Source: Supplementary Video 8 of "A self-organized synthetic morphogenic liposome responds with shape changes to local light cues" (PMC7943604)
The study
The authors build cell-free synthetic "cells": giant lipid vesicles enclosing a microtubule aster (pig tubulin, purified human centrosomes) and a light-controlled signalling system. 488 nm light activates membrane-bound iLID, which binds the kinase SspB-AuroraB; the kinase phosphorylates stathmin, a tubulin-sequestering protein, opposed by a phosphatase.

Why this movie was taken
It tests local light on an osmotically deflated vesicle that starts in a polar shape with few but strong protrusions. Light is applied locally to one flank of the main protrusion (the left), then to the opposite flank, then globally. Left panel: confocal tubulin-Alexa647 in inverted green (darker means more tubulin), overlaid with SspB-AuroraB-Alexa488 translocation in blue. Right panel: transmission image with the vesicle outline false-coloured by membrane curvature. The printed clock runs from -100 s to 370 s (60 frames, about 8 s apart on average); local irradiation starts at 0 s. Switching times are not given in the text available. Scale bar probably 10 µm, as in the matching figure.

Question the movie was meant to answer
Does light applied at different places change the vesicle's shape, its protrusions, its microtubules or the kinase distribution, and if so where and when?

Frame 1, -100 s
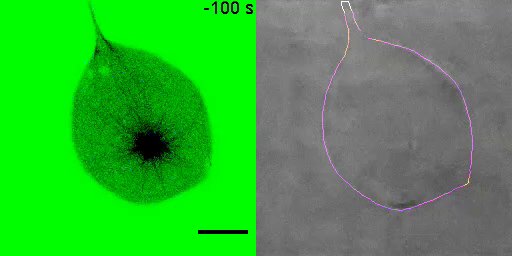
This synthetic cell is a lipid vesicle whose only skeleton is a microtubule aster, and before any local light it is already polar. Dynamic microtubules grow from the centrosome and push on the membrane. Osmotic deflation has left the membrane slack, so bundled microtubules can draw it into a tube where they win against tension and bending stiffness. Here faint tubulin-rich fibres run from the dense aster core toward one pole and converge in a cone that narrows into a long, thin protrusion extending out of view. The aster sits off-centre, away from that pole, perhaps because the long bundle pushes back on it. A small corner of raised curvature on the flank nearest the aster may mark a second site of pushing. The haze filling the lumen is probably mostly unpolymerised tubulin, some of it held by stathmin.

The kinase is not visible anywhere yet, not even in the lumen where most of it should be, apparently because the 488 nm light that would show it would also activate iLID. The missing membrane patch therefore says nothing about where AuroraB is. Light should recruit AuroraB to the lit membrane, where it phosphorylates stathmin, releasing tubulin and favouring microtubule growth; the phosphatase should limit how far that effect spreads. The experiment asks whether lighting one flank, then the other, then the whole vesicle can redirect an established protrusion, or whether the existing shape and microtubule bundle resist the signal.

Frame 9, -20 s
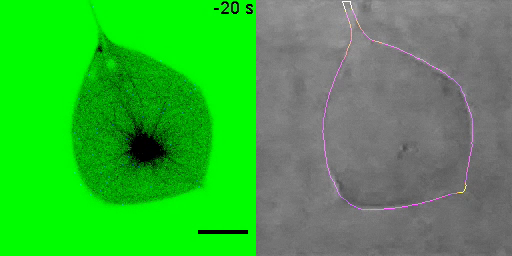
The synthetic cell keeps its polarity without local light, but a second protrusion site is already trying to open. The main protrusion and the fibres leading into it persist. At the corner near the aster, the transmission outline traces a short tube at -80 s and a slightly longer one at -40 s, with only a sharp or soft corner in the frames between. Fibres point from the aster toward that corner late in the interval, supporting the earlier guess that microtubules push there. The tube carries little tubulin, so it is either thin and brief or mostly outside the confocal plane; a broken outline allows some tracing error, but both tips leave the same corner.

The body meanwhile changes from rounded to more angular: the end away from the protrusion flattens and a shoulder forms on one side of it. The slack membrane probably spans between contacts like a tent, though a slight rotation or focus shift could add to the change. Individual fibres around the aster appear and fade between frames, consistent with dynamic instability or with fibres moving in and out of the optical plane. Tubulin-dense spots at the protrusion's base come and go, and could be bundle segments or aggregates. AuroraB remains unseen without its exciting light, but no signal has been applied, so this remodelling is the baseline against which any light response must be judged.

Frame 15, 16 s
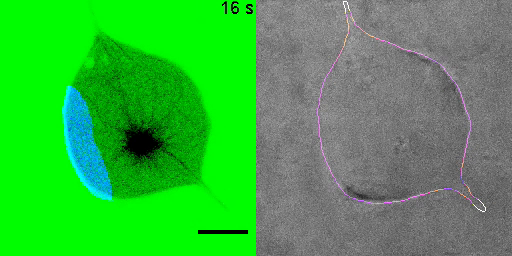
The synthetic cell grows a clear second protrusion before the light reaches it. By -10 s the corner near the aster has become a thin membrane tube, longer than its earlier brief tips. From 0 s a tubulin-rich bundle runs from the aster into it, and tubulin in the tube is plainest at 8-12 s, which strengthens the idea that microtubules push there. Since the tube came first, it belongs to spontaneous remodelling and is not a light response. It persists with a fluctuating tip, slightly shorter at 16 s.

AuroraB becomes visible on the lit flank at 0 s, already brighter along the membrane than in the lumen beside it. The membrane signal then climbs further until about 8 s while the lumen beside it stays level, so activated iLID is probably capturing kinase during these seconds. The sharp inner edge is probably the limit of illumination, so kinase outside it goes unseen.

That flank creeps outward only as the whole vesicle drifts: its distance from the aster stays at about 14 µm, and no protrusion forms there. The main protrusion persists, but its fibres and basal tubulin spots look fainter by 16 s, from microtubule turnover or focus.

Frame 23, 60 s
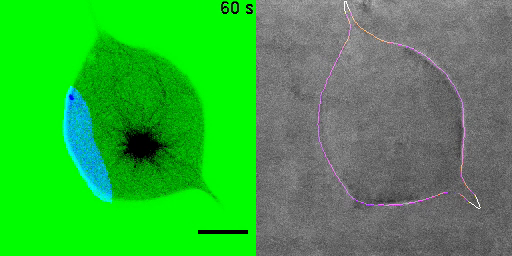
The synthetic cell's second protrusion vanishes and returns at the same corner, but the microtubules behind it never leave. By 20 s the visible tube has shrunk to a blunt corner, yet aster fibres still run most of the way to it at 20-24 s; only at 28 s does the strongest fibre point beside it. At 32 s a fibre reaches the corner again and a small tip appears, by 40 s a tube is back, and by 50 s a thick bundle fills a long tube, slightly shorter and bent at 60 s. Because the bundle largely survives and the tube is lost within 4 s, a tilt out of focus or a short retraction of the bundle's far end fits better than loss of the whole bundle.

AuroraB stays enriched on the lit membrane, yet that flank grows no protrusion and straightens somewhat. The dense speck there, also seen just outside the lit zone, is probably a tubulin aggregate; whether it also holds kinase is unclear. The main protrusion persists, and both necks flare by 60 s, giving a more bipolar, lemon-like body. A causal link to the light remains unproven.

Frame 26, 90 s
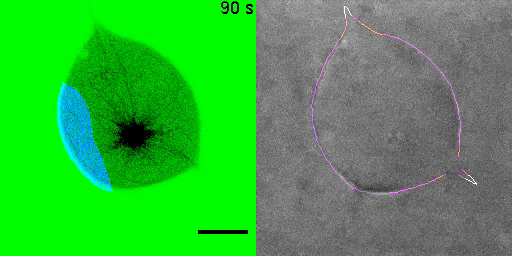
The second protrusion goes through another growth-and-retraction cycle, and this time the whole body moves as it shortens. Its bundle fills a longer tube at 70 s and is still extended, thin and straight, at 80 s; by 90 s the tubulin signal ends in a blunt corner. The bundle now bows gently between aster and corner, consistent with microtubules bending under membrane load, although shortening could also contribute. The transmission outline still traces a short tip, so part of the tube probably survives outside the confocal plane or with little tubulin in it.

Between 80 and 90 s the body rounds up and shifts about 1.5 µm toward the main pole, while the neck of the main protrusion stays in place, so this is not simply stage drift. Growth inside the vesicle cannot by itself move the whole vesicle; the second tube may have been held from outside, for example by its tip sticking to the glass, and its loosening let the body recoil. The AuroraB-rich flank becomes more convex as well, but it still has no protrusion, so its bulge may be part of this rounding. The main protrusion persists, and fibres toward it look clearer at 90 s. The tubulin speck is gone from view by 70 s, more likely moved than dissolved.

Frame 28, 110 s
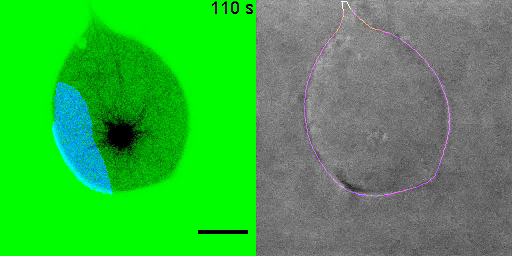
The synthetic cell loses its visible second protrusion, and its body recoils away from that corner. By 100 s the tubulin bundle between aster and corner is no longer visible and the transmission outline has no tip; at 110 s only a blunt angle remains. From 80 to 100 s the body centre has shifted about 3 µm, directly opposite to the lost tube, while the main neck holds its place. Such a recoil suggests that the tube really let go rather than only tilting out of focus. Most likely the bundle depolymerised or buckled, and the pull of the tube on the body ended.

The body narrows slightly and extends toward the main protrusion, whose fibres and neck persist. Slack membrane freed from the lost tube may be feeding that pole.

The aster moves closer to the lit flank, from about 14 to 13 µm, perhaps because the bundle that braced it against the other side is gone. A short fibre may enter the lit zone at 110 s, but no protrusion forms there. AuroraB's bright rim now covers only the part of the lit flank away from the main protrusion; the rest of the membrane has probably drifted beyond the fixed light boundary, so this need not mean kinase release. Earlier cycles of this corner make a light-driven collapse possible but unproven.

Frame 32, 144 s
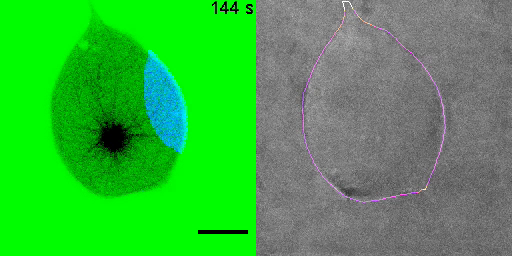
The synthetic cell now gets its signal on the opposite flank: the light switches between 130 and 140 s, and AuroraB faintly lines the newly lit membrane at 140 s and more clearly at 144 s. This fits capture of freely diffusing kinase by freshly activated iLID within seconds. Its release from the first flank cannot be followed, because kinase outside the illuminated zone goes unseen.

Shape and polarity do not visibly redirect within these first seconds. The main protrusion and its fibres persist, and neither flank grows a new one. By 144 s a fibre bundle points from the aster into the lit zone, but fibres have come and gone in many directions, so this is not yet a response.

The aster continues toward the first flank, from about 13 to 12 µm away, and nearly all of this shift comes before the switch. Loss of the bundle toward the second site could have unbalanced it, but growth altered by the first light cannot be excluded.

The old corner sharpens, with a small outlined tip at 130 s and a sharp point at 144 s but no tubulin bundle. That site may still be weakly probed by microtubules, though the broken outline at 130 s could be a tracing error.

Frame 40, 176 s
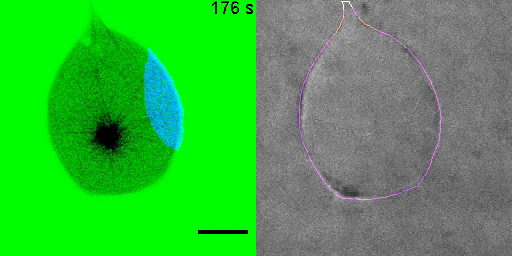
The synthetic cell keeps its single main pole under the new light, while the old second site fades. That corner still anchors a thin tube at times: a faint tubulin line extends beyond it at 156 s, where the transmission outline also finds a tip, and the outline finds one again at 172 s. The tube was therefore probably never fully retracted, only too thin or out of focus to trace every time. No thick bundle reaches it, and by 176 s the corner has relaxed into a smooth curve, as expected if slack membrane rounds up once microtubules stop pushing.

AuroraB stays enriched on the lit membrane, yet over 30 s of signalling brings no protrusion there. The aster fibre bundle that pointed into this zone is gone by 148 s, so it was turnover rather than a response. The main protrusion keeps its neck, and fibres converging on it are clearer at 176 s, consistent with an established bundle holding polarity. The aster's drift is mostly shared with the whole vesicle.

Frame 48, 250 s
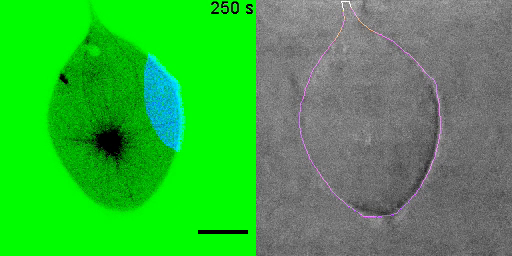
The synthetic cell stretches into a bipolar, lemon-like shape by extending the end opposite its main protrusion. That end is still broad and flattened at 210 s; by 220 s it has tapered and the body is about 1.5 µm longer, and it then holds this length to 250 s. An aster fibre points into it at 190-220 s, so microtubules probably push the slack membrane outward, while the aster itself shifts only slightly that way. A thin tube outlined beside this end at 210 s continues the drift of the old second site around the body toward the pole opposite the main protrusion. The new taper may therefore be that site's successor, though no tubulin fills the tube and a tracing error stays possible.

The AuroraB-lined flank also becomes angular: a blunt corner is clear by 220 s, sharpens slightly and shifts toward the main protrusion by 250 s, with faint aster fibres toward the lit zone at 220-250 s. Stathmin inhibition favouring growth there is plausible, but tenting between the two poles could do the same, and no protrusion emerges.

Meanwhile a fibre bundle extends toward the unlit flank by 240 s, ending visibly short of the membrane and arguing against exclusively light-directed growth. The dense tubulin speck there, probably an aggregate, drifts toward the main protrusion, which persists.

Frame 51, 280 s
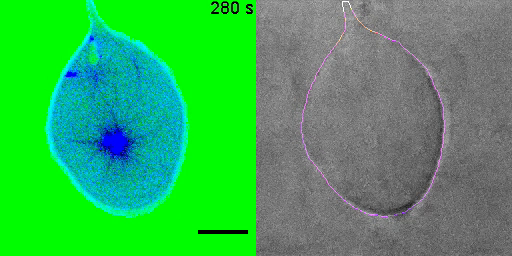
The synthetic cell now gets its signal everywhere: light becomes global between 270 and 280 s, and AuroraB lines the whole visible membrane, including the neck and base of the main protrusion. This suggests activatable iLID is present all around, so the earlier patches were set by light rather than by fixed membrane domains.

The shape change came first. The blunt corner on the lit flank is at its sharpest at 260 s but has rounded by 270 s, still under local light, and the opposite end becomes broader. Sustained local signalling therefore did not stabilise that corner; pushing or tenting probably eased. A tiny bump between this flank and the main neck is also present at 270 s, before the global light. The main protrusion persists, with fibres toward it clearer at 270 s, and the bundle toward the formerly unlit flank remains.

The kinase channel is also strong in the aster core and the drifting speck, at full strength in the first globally lit frame. AuroraB already bound to microtubules is possible, since the chromosomal passenger complex, of which it is part in cells, binds them (PMC3912212), but tubulin bleed-through or autofluorescence fits as well. Two small round tubulin-poor inclusions, perhaps internal vesicles, line up one behind the other near the neck.

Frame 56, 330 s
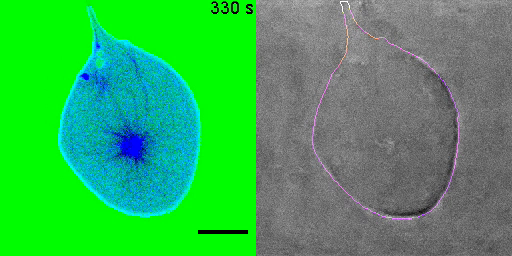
Under global light the synthetic cell keeps its main pole and tries only small bumps elsewhere. AuroraB stays along the whole visible membrane, slightly stronger at 290 s than at 280 s. On the second-lit flank a slight bulge at 290 s becomes a small bump containing a tubulin-dense dot at 300 s, weakens by 310 s and is gone by 320 s. A microtubule end may have pushed there briefly, though no continuous fibre links the dot to the aster.

A small shoulder beside the main neck lasts longer. It grows from a bump present before the global light, is distinct from 290 s, and moves closer to the neck by 330 s. A long curved fibre leading toward that region is clear again by 320-330 s, so microtubules may hold it out, while the neck becomes more sharply set off from the body.

The bundle toward the first-lit flank fades by 300 s, yet that flank turns angular by 320 s. The body and aster drift away while this corner lags, so its distance from the aster grows from about 12 to 14 µm between 300 and 330 s. Membrane stretched from a point that stays behind could shape it without a visible bundle.

Kinase all around has thus brought no lasting new protrusion within 50 s, and the only lasting bump predates it.

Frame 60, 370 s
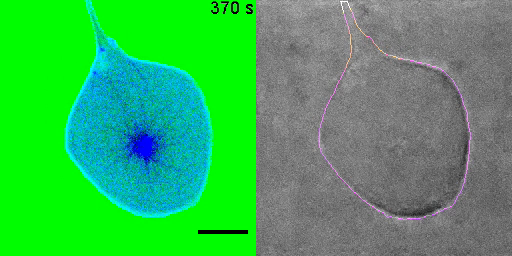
The synthetic cell ends the movie still polar, with its membrane increasingly stretched between contact points. The shoulder beside the main neck persists and sharpens into a small spur by 370 s. As the membrane beside it turns concave, the neck becomes a broader cone. The long curved fibre leading to this region stays visible until 360 s, then fades, so microtubules probably help push there and feed slack membrane into the existing pole.

The second-lit flank grows angular from 350 s, and a corner appears by 370 s between it and the opposite end. Aster fibres point toward that corner at 350-360 s, just before it sharpens, consistent with pushing, though tenting could contribute. The corner on the first-lit flank also persists, while the aster moves on from it and sits nearer the middle of the body. The speck fades by 360 s, probably leaving focus.

AuroraB remains along the whole membrane. About 90 s of global light therefore accompanies angular remodelling, but no second long protrusion. Since similar corners arose before irradiation, the movie shows that light recruits the kinase but not that it causes these shapes; the established pole outlasts every light pattern.

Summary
This synthetic cell gets its shape from a contest: dynamic microtubules push outward from the centrosomal aster, while membrane tension and bending stiffness pull back. Osmotic deflation leaves enough slack membrane for bundles to draw out tubes. From -100 s the vesicle is already polar, with fibres converging on one long protrusion that persists to 370 s.

A second protrusion site near the aster shows brief outlined tips at -80 and -40 s and a clear tube from -10 s, before irradiation. The tube drops from view at 20 s, returns with a thick bundle at 50-80 s, and is lost by 100 s, when the body recoils about 3 µm away from it. Over the next half minute the aster shifts about 1 µm closer to the lit flank. Thin outlined tips recur until 210 s, drifting round toward the pole opposite the main protrusion.

AuroraB appears on the first flank's membrane from 0 s, on the opposite flank from 140 s, and around the whole membrane from 280 s. Stathmin phosphorylation should then release tubulin, but the movie does not show this step. During the second illumination the vesicle becomes lemon-shaped (220-250 s) and the lit flank angular, rounding by 270 s. Global light accompanies brief bumps, a spur grown from a bump already present at 270 s, and new corners, but no second long protrusion.

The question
The movie answers this partly. For the kinase, AuroraB is recruited to the membrane wherever light falls: within each lit zone the membrane outshines the lumen from the first frame and strengthens over roughly 10 s. Kinase outside the light is invisible, so neither its earlier position nor its release can be judged. For shape and microtubules the answer is not clear. Neither lit flank grows a lasting protrusion, the aster does not visibly thicken, and the main protrusion never redirects, although its tip lies outside the view. The second protrusion's loss (90-100 s), the aster's shift (90-130 s), the blunt corner (220-260 s) and the late angularity (320-370 s) coincide with light, but tubes and corners also came and went before 0 s. Established polarity appears to resist the signal; one vesicle without a matched dark control cannot exclude weaker effects.

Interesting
1. The second protrusion repeatedly returns to nearly the same corner. The site may keep a residual tube or aligned microtubules that guide regrowth, or a tip stuck to the glass, which would also explain the recoil when it lets go. The recurrence is fairly certain, the memory is a guess. Volumetric imaging with a membrane dye, plus brief microtubule depolymerisation, would show whether regrowth still chooses that site.

2. A fibre bundle extends toward the unlit flank at 240-290 s without visibly reaching it. Phosphorylated stathmin may spread across the lumen faster than phosphatase resets it, or this may be ordinary turnover, which I think at least as likely. A stathmin-tubulin FRET reporter and counts of fibre directions in many vesicles, with kinase-dead controls, would separate these.

3. Under global light the kinase channel is strong in the aster core (280-370 s), at once and without growing; other vesicles of the same study show it too. AuroraB could already sit on microtubules or the centrosome, a pool away from the membrane, but tubulin bleed-through or autofluorescence is equally plausible. Vesicles lacking the kinase, or with unlabelled tubulin, would test this.

